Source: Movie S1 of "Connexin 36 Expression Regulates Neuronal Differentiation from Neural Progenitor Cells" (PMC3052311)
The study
The authors use lentiviruses to lower or raise Cx36, a gap junction protein, in rat neurons and neurosphere cultures, and test what this does to dye exchange between cells and to the cell types formed.

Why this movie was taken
It is a fluorescence recovery after photobleaching (FRAP) test of gap junction communication. Primary striatal neurons from E18 rats were transduced with a lentivirus carrying an anti-Cx36 shRNA and imaged 7 days later. They were loaded with CFDA, a fluorescent dye that can pass through gap junctions. One cell in a cluster was bleached with the laser (5 frames, 30 s in total), then imaged every 20 s for 15 min (45 frames), on a confocal microscope with a 40x oil objective. The movie has 64 frames, so the exact time of each is uncertain. Single panel; colour appears to code intensity, from black/blue (low) through purple and orange to yellow/white (high). The shRNA vector also carries EGFP, which may add to the signal. No clock or scale bar is visible in the frames supplied.

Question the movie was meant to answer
After one cell is bleached, how does its fluorescence change over time compared with that of its unbleached neighbours?

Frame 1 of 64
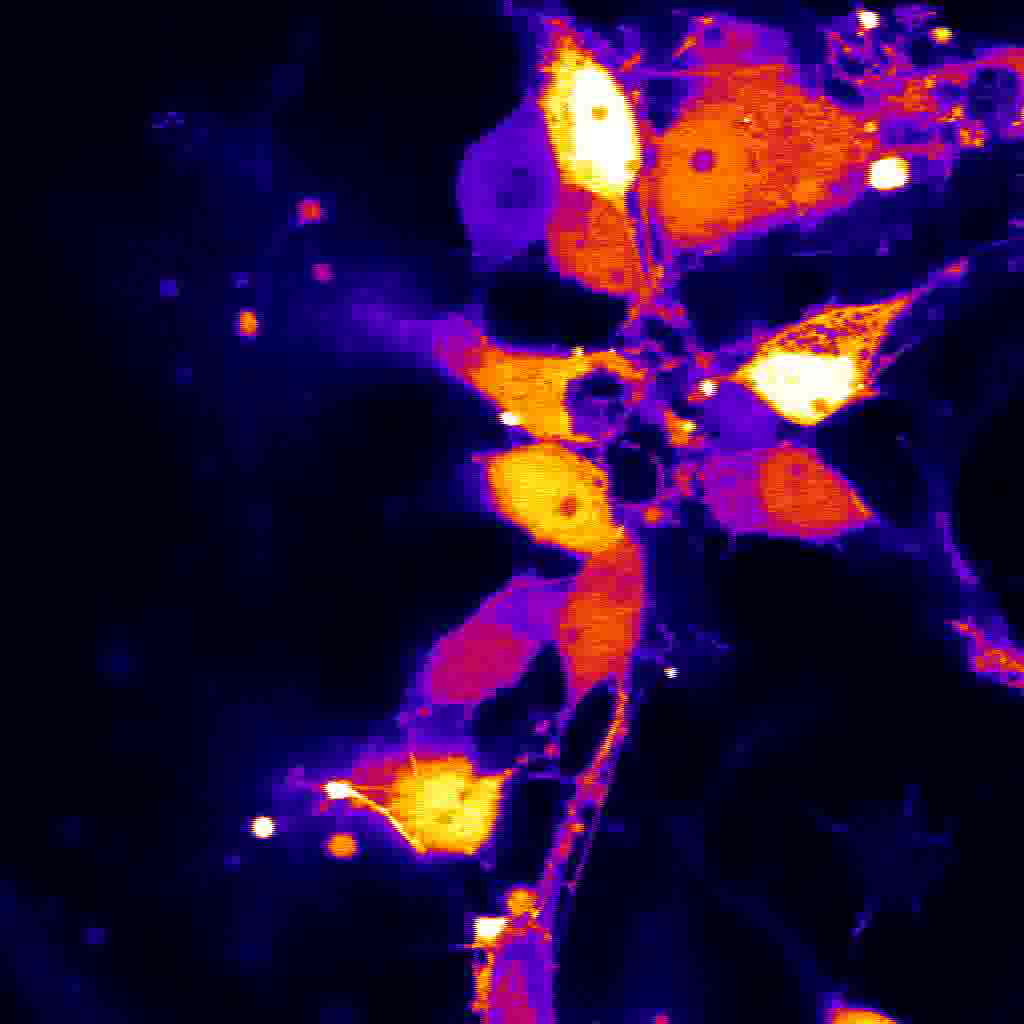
These are embryonic rat striatal neurons, clustered with cell bodies touching and thin neurites running between them, one bundle leading away from the group. Each neuron takes up CFDA, which crosses the membrane as an uncharged ester; esterases inside cut it to a charged fluorescent product that leaks out only slowly. That product is small enough to pass through gap junctions, paired connexin channels joining the cytoplasm of adjacent cells, whereas EGFP is far too large. Cx36 is the main neuronal connexin, and here an shRNA has been lowering it for seven days. Bleaching one cell destroys its dye, so any sustained recovery would have to come mostly from coupled neighbours, apart from continued ester cleavage.

The neurons look intact and loaded. Signal fills both cytoplasm and nucleus, sparing small round spots that are probably nucleoli, and organelles mottle the cytoplasm of some cells. No cell stands out as freshly bleached, so this is probably the pre-bleach state, although some cells are dim. Touching neurons differ sharply in brightness, as where a very bright cell abuts a faint one. That fits weak dye exchange, but unequal loading, esterase activity or EGFP expression could produce it too, so only the bleach can test coupling.

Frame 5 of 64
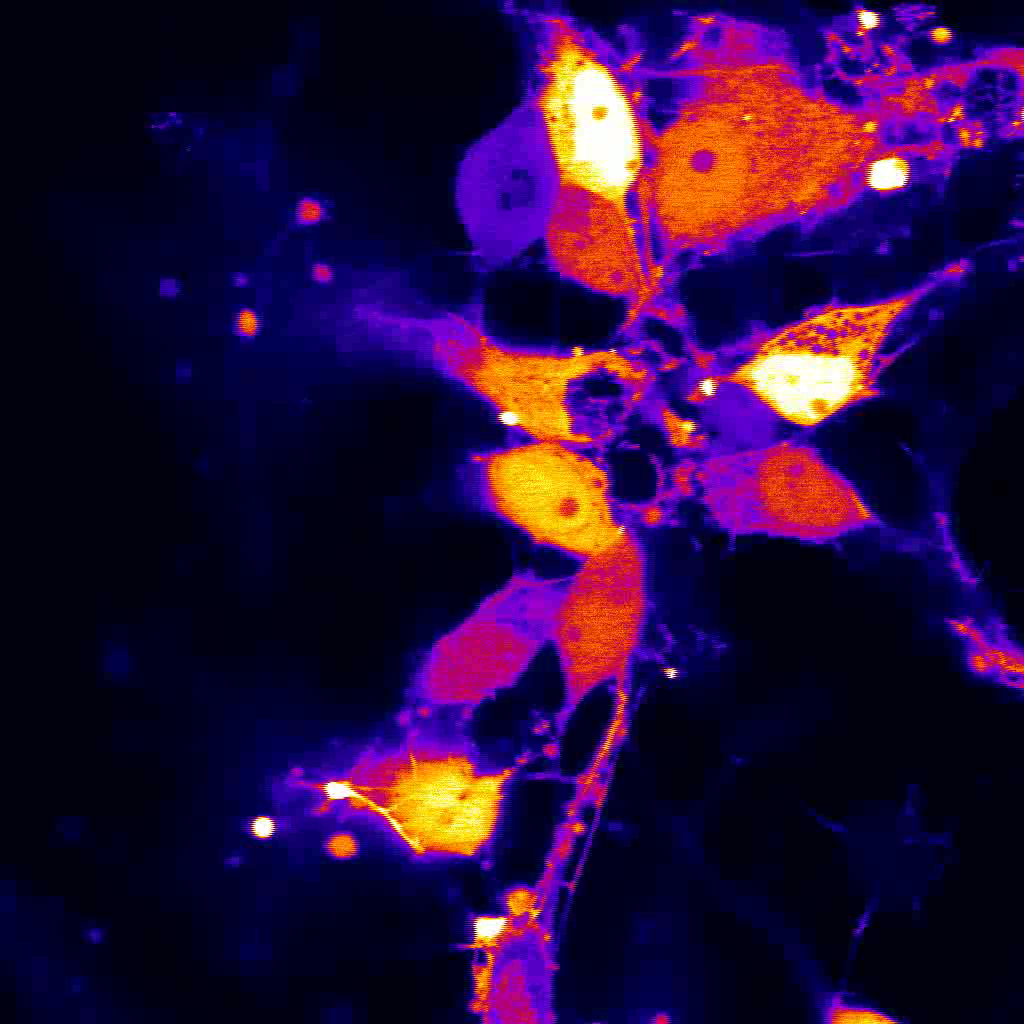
The neurons hold their dye steadily. No cell has lost its signal, so the bleach has not visibly begun and this still looks like the baseline. Each cell keeps roughly the same brightness, so over this short stretch ester cleavage, leakage and imaging bleach cause no obvious net change, which would make a later sudden loss in one cell easy to attribute to the laser. The finer cytoplasmic texture is mostly clearer image encoding rather than a change in the cells.

That detail shows many small dye-poor spots in the cytoplasm of the bright neuron at the right of the cluster, beside its evenly filled nucleus. They are probably organelles or vacuoles that exclude the dye.

The steep brightness steps between touching neurons also persist. Fast, free exchange would tend to level a diffusible dye, but the interval is short and EGFP or unequal loading could maintain the difference, so coupling remains untested.

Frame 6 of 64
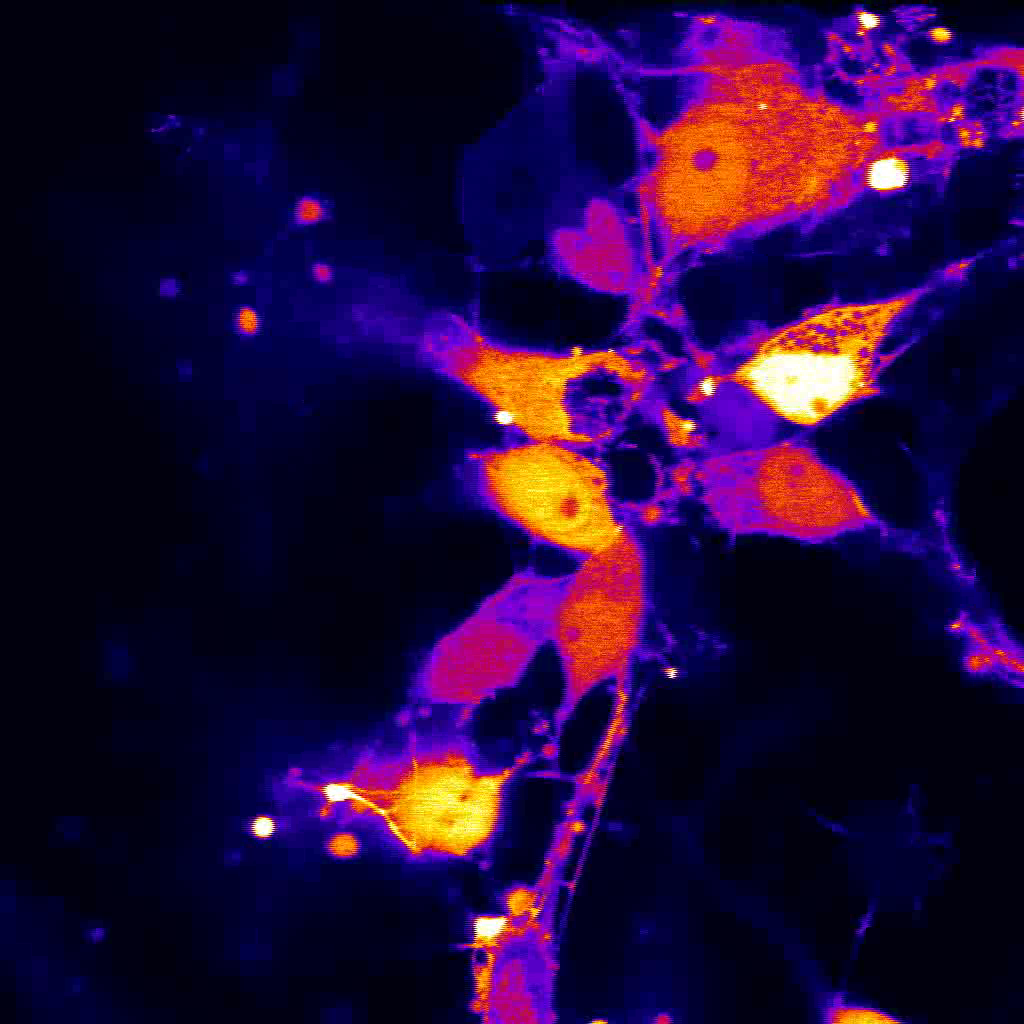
The laser has now destroyed the dye in the very bright neuron at the top of the cluster. Its nucleus and cytoplasm both went dark within one frame, leaving about 3% of the signal, as expected when mobile dye mixes through the cell and keeps entering the beam. Any EGFP there must have been largely bleached too.

The loss is not confined to one cell. The dim neuron touching it keeps only about a quarter of its signal. The neuron below loses about three quarters of the signal from its cytoplasm, while its nucleus, marked by its nucleoli and already outlined before the bleach, keeps about two thirds and stands out sharply. The bleach region or its out-of-focus light cone probably clipped both cells; dye draining through junctions into the target during bleaching could also contribute, and this frame cannot separate the two. A nucleus that stays bright beside emptied cytoplasm suggests that much of the signal crosses the nuclear envelope only slowly.

The large neuron on the other side loses only about 3% and the more distant cells hold steady, so neither general bleaching nor a focus shift explains the loss. The large neuron and the nucleus of the partly depleted neighbour are now the nearest dye reserves, and recovery has yet to be tested.

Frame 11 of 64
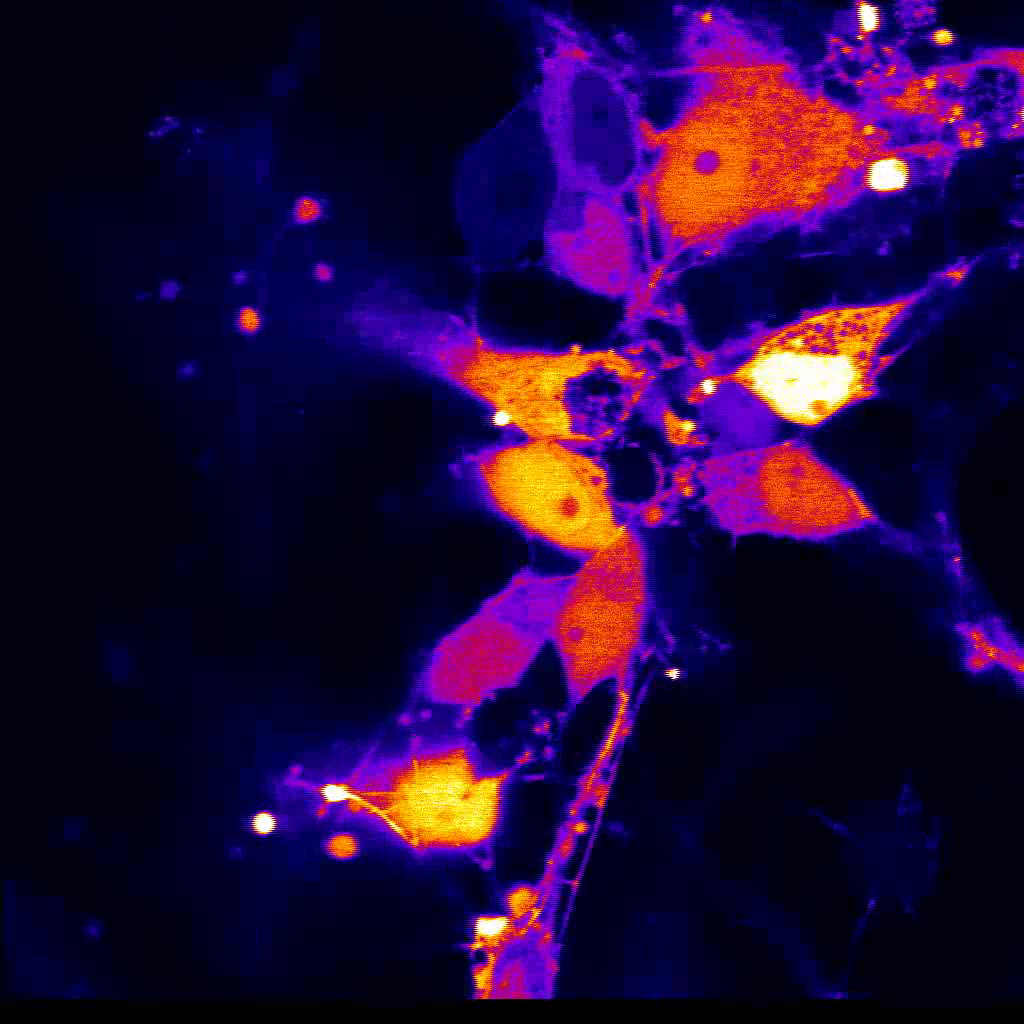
The bleached neuron is regaining signal, cytoplasm first and nucleus later. Its cytoplasm reappears within one frame of the bleach and then brightens slowly to about a fifth of its starting level, while the nucleus stays dark at first and is only faintly filled by now, at under a tenth, its nucleolus visible again. Recovery of the whole cell is still small, at roughly 12% of the original brightness.

The source is unsettled. Coupled neighbours could supply dye, but so could unbleached dye in the cell's own neurites and out-of-focus cytoplasm, or fresh ester cleavage. The nuclear lag matters: free dye this small normally crosses nuclear pores within seconds, so part of the returning signal may be EGFP or protein-bound dye, unless the laser was still bleaching the nucleus.

The neuron below shows the mirror image: its depleted cytoplasm refills while its brighter nucleus fades slightly, consistent with slow exit from the nucleus inside a partly clipped cell. Its cytoplasm is already dimmer than the target's, so it is an unlikely net donor. The faint neighbour gains only a trace and stays dim. The large neuron and the distant cells hold their levels, so none shows donor loss.

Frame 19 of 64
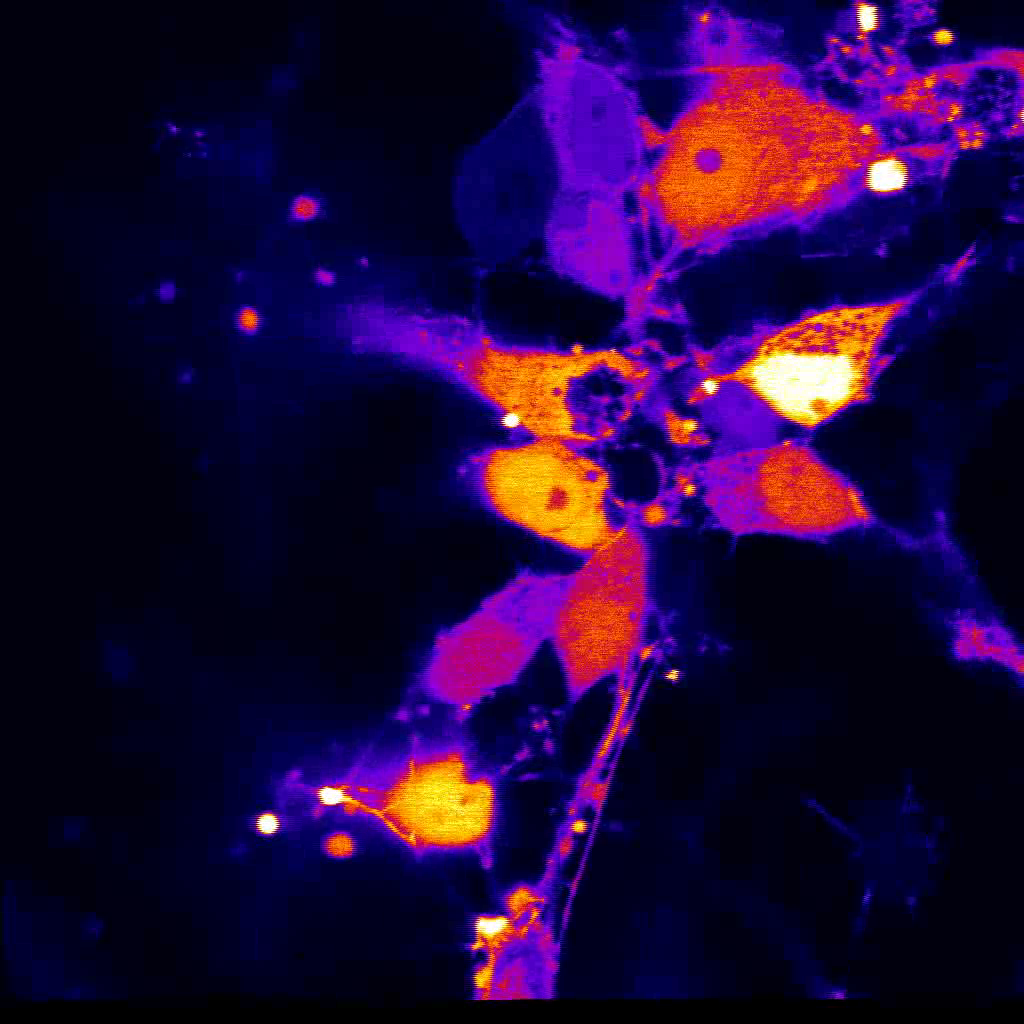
The bleached neuron is now mainly evening out its own contents. Its nucleus, clearly darker than the surrounding cytoplasm before, brightens gradually over several frames until the two nearly match, while the cytoplasm gains little or nothing. Net recovery is therefore slowing, and the cell remains below a fifth of its original brightness. Filling over minutes is slow for free dye, but in cultured cells EGFP bleached in one compartment takes up to about 5 min to re-equilibrate through nuclear pores (PMC2843706), so EGFP or bound dye probably contributes; neither would report coupling.

The neuron below keeps losing signal from its brighter nucleus while its cytoplasm gains a little, and the cell as a whole moves toward the bleached cell's level. Its cytoplasm stays dimmer than the bleached cell's, and gap junctions join cytoplasm to cytoplasm, so redistribution within it explains the change better than donation. The large neuron dims slightly, as do several distant cells, so leakage, imaging bleach or focus drift explains its loss without a donor role. The faint neighbour stays dim. Steep differences between touching cells thus persist, which fits weak coupling under Cx36 knockdown without proving it.

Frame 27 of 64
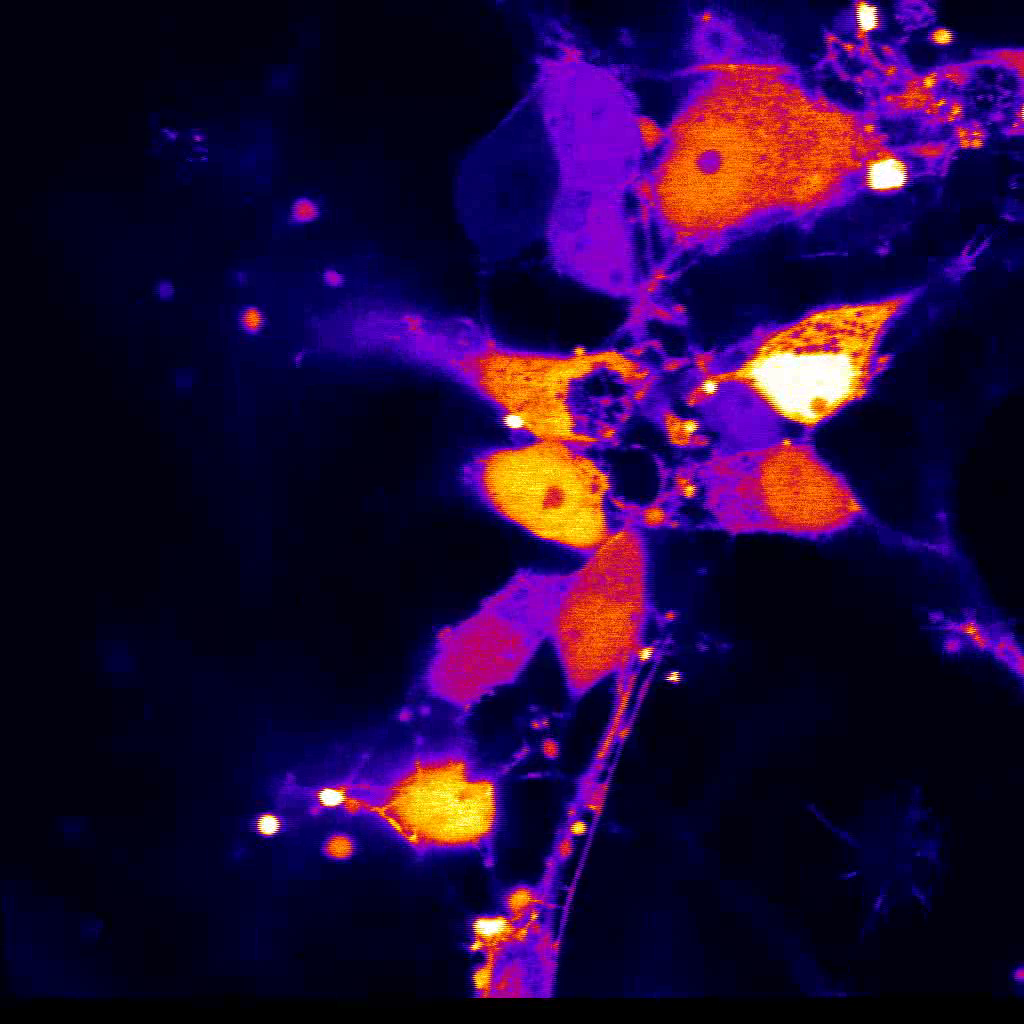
The bleached neuron's nucleus overtakes its cytoplasm, which returns the cell toward the nucleus-rich distribution it had before the bleach. The two match about halfway through this stretch, and by its end the nucleus is roughly a sixth brighter, while the cytoplasm has barely changed. The neuron below loses a little more from its nucleus, so the two cells now average almost the same level and their border becomes hard to see. A rise on one side with a fall on the other could suggest exchange between this pair, but the lower cell's cytoplasm is still the dimmer of the two, so a net flow from it through junctions or a cytoplasmic bridge would run against the gradient. Separate mixing inside each cell, ending at similar levels by chance, fits better.

The large neuron keeps its much higher signal and the faint neighbour stays dim, so neither equilibrates with the target, which fits little coupling there. Recovery has reached only about a fifth of the original brightness.

Several distant neurons hold steady or brighten slightly, so their earlier slight dimming was probably partly focus or detection drift rather than steady dye loss. The bright neuron at the right splays its neurite tip into a fork, probably as growth-cone exploration, and a round, dye-filled bead brightens on the neurite bundle leaving the cluster, probably a varicosity or bleb.

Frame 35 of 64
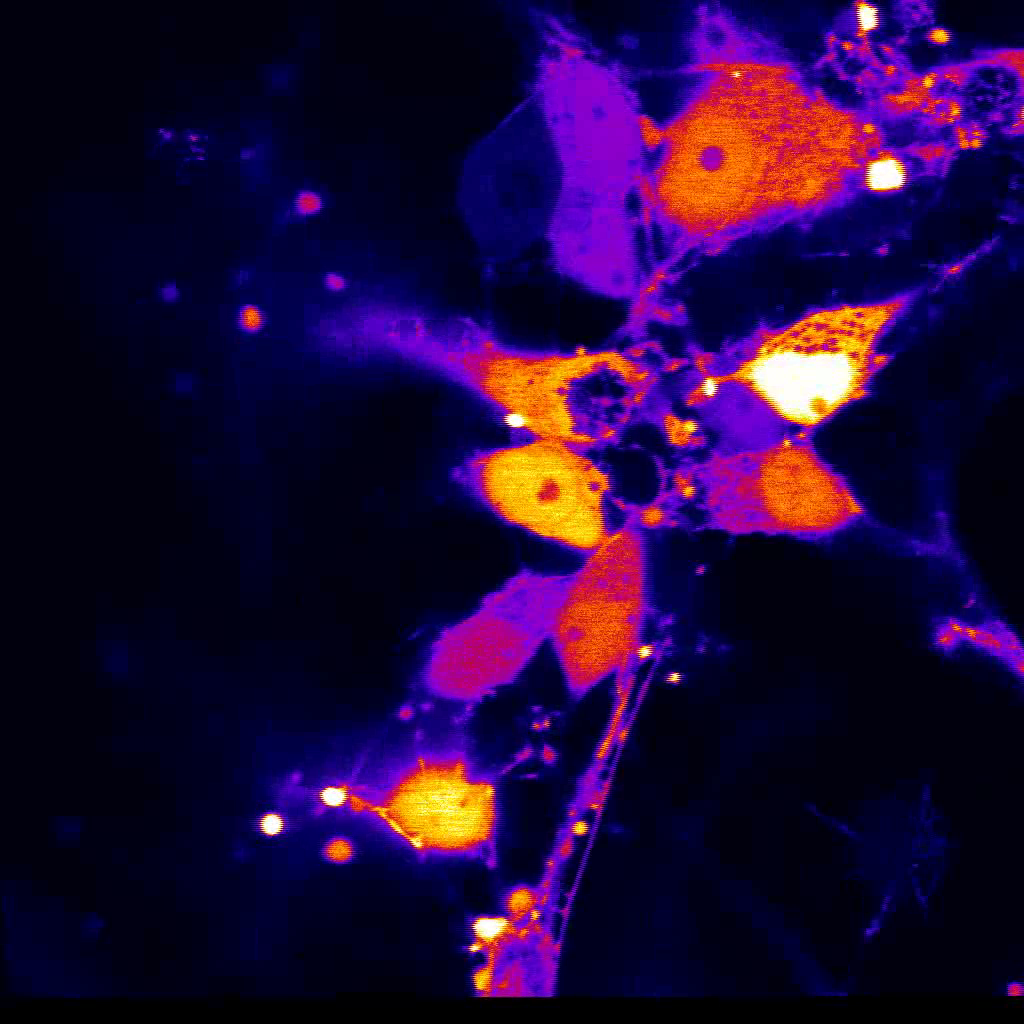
The bleached neuron completes its slow nuclear refill and levels off. Its nucleus gains about another seventh, mostly in the first six frames, and then holds about a quarter brighter than the cytoplasm, close to the ratio before the bleach. The cell as a whole stands near a quarter of its starting brightness. The neuron below stays level, so the bleached cell now edges above it; two cells sharing dye freely would settle at one level rather than cross. Internal mixing therefore looks nearly complete, and any further dye entry is too slow to see or is offset by leakage and imaging bleach.

The faint neighbour is the telling case: it shares a long border with this pair, yet the brightness step stays sharp and neither side drifts toward the other. The large neuron also stays much brighter, though it meets the pair over only limited contact. This fits little dye exchange after Cx36 knockdown, but trapped EGFP could hold part of each difference, and this cluster alone cannot assign the cause to the knockdown.

The neurons remain active. The bright neuron's forked neurite tip draws into one thin, longer process, and a faint spiky structure apart from the cluster, probably a growth cone, rearranges its fingers.

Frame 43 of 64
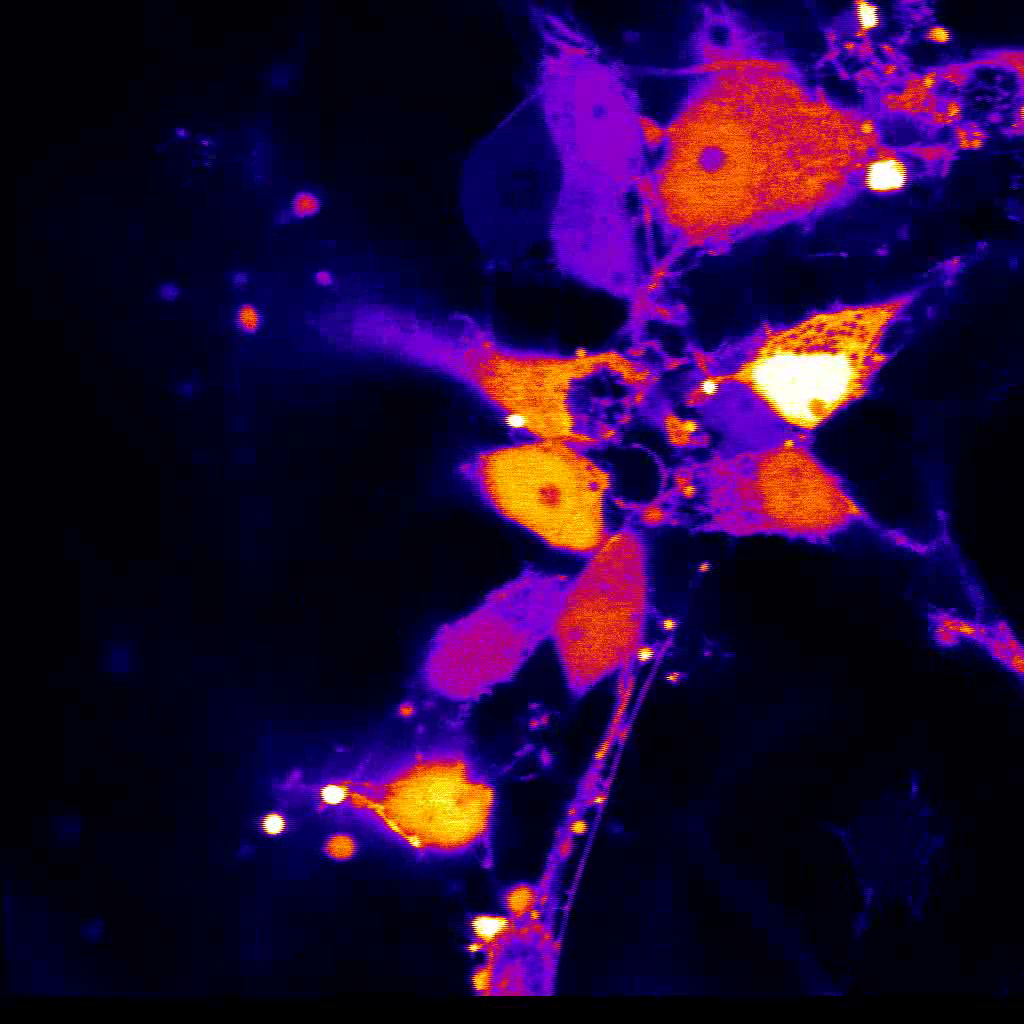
The bleached neuron stays on its plateau, its nucleus still about a third brighter than its cytoplasm. The neuron below fades by several percent and so falls further beneath it in both nucleus and cytoplasm, while the faint neighbour is still dim behind a sharp border, so several more minutes bring no visible equalisation. The large neuron and several distant, brighter ones fade by a similar few percent. Since cells far from the target fade too, leakage, imaging bleach or focus drift explains this better than donation to the bleached cell. The target fades a little less than they do, so a trickle of dye balancing its loss cannot be excluded. The lasting steps still fit weak coupling, with trapped EGFP the main alternative.

The neurites keep remodelling. The bright neuron's process shortens and its tip broadens again, as in growth-cone retraction and renewed spreading. The process leaving the neuron below it becomes clearer and thicker out to its branch point, probably because cytoplasm moves in or the process shifts into focus. A second round, dye-filled bead appears beside the neurite bundle.

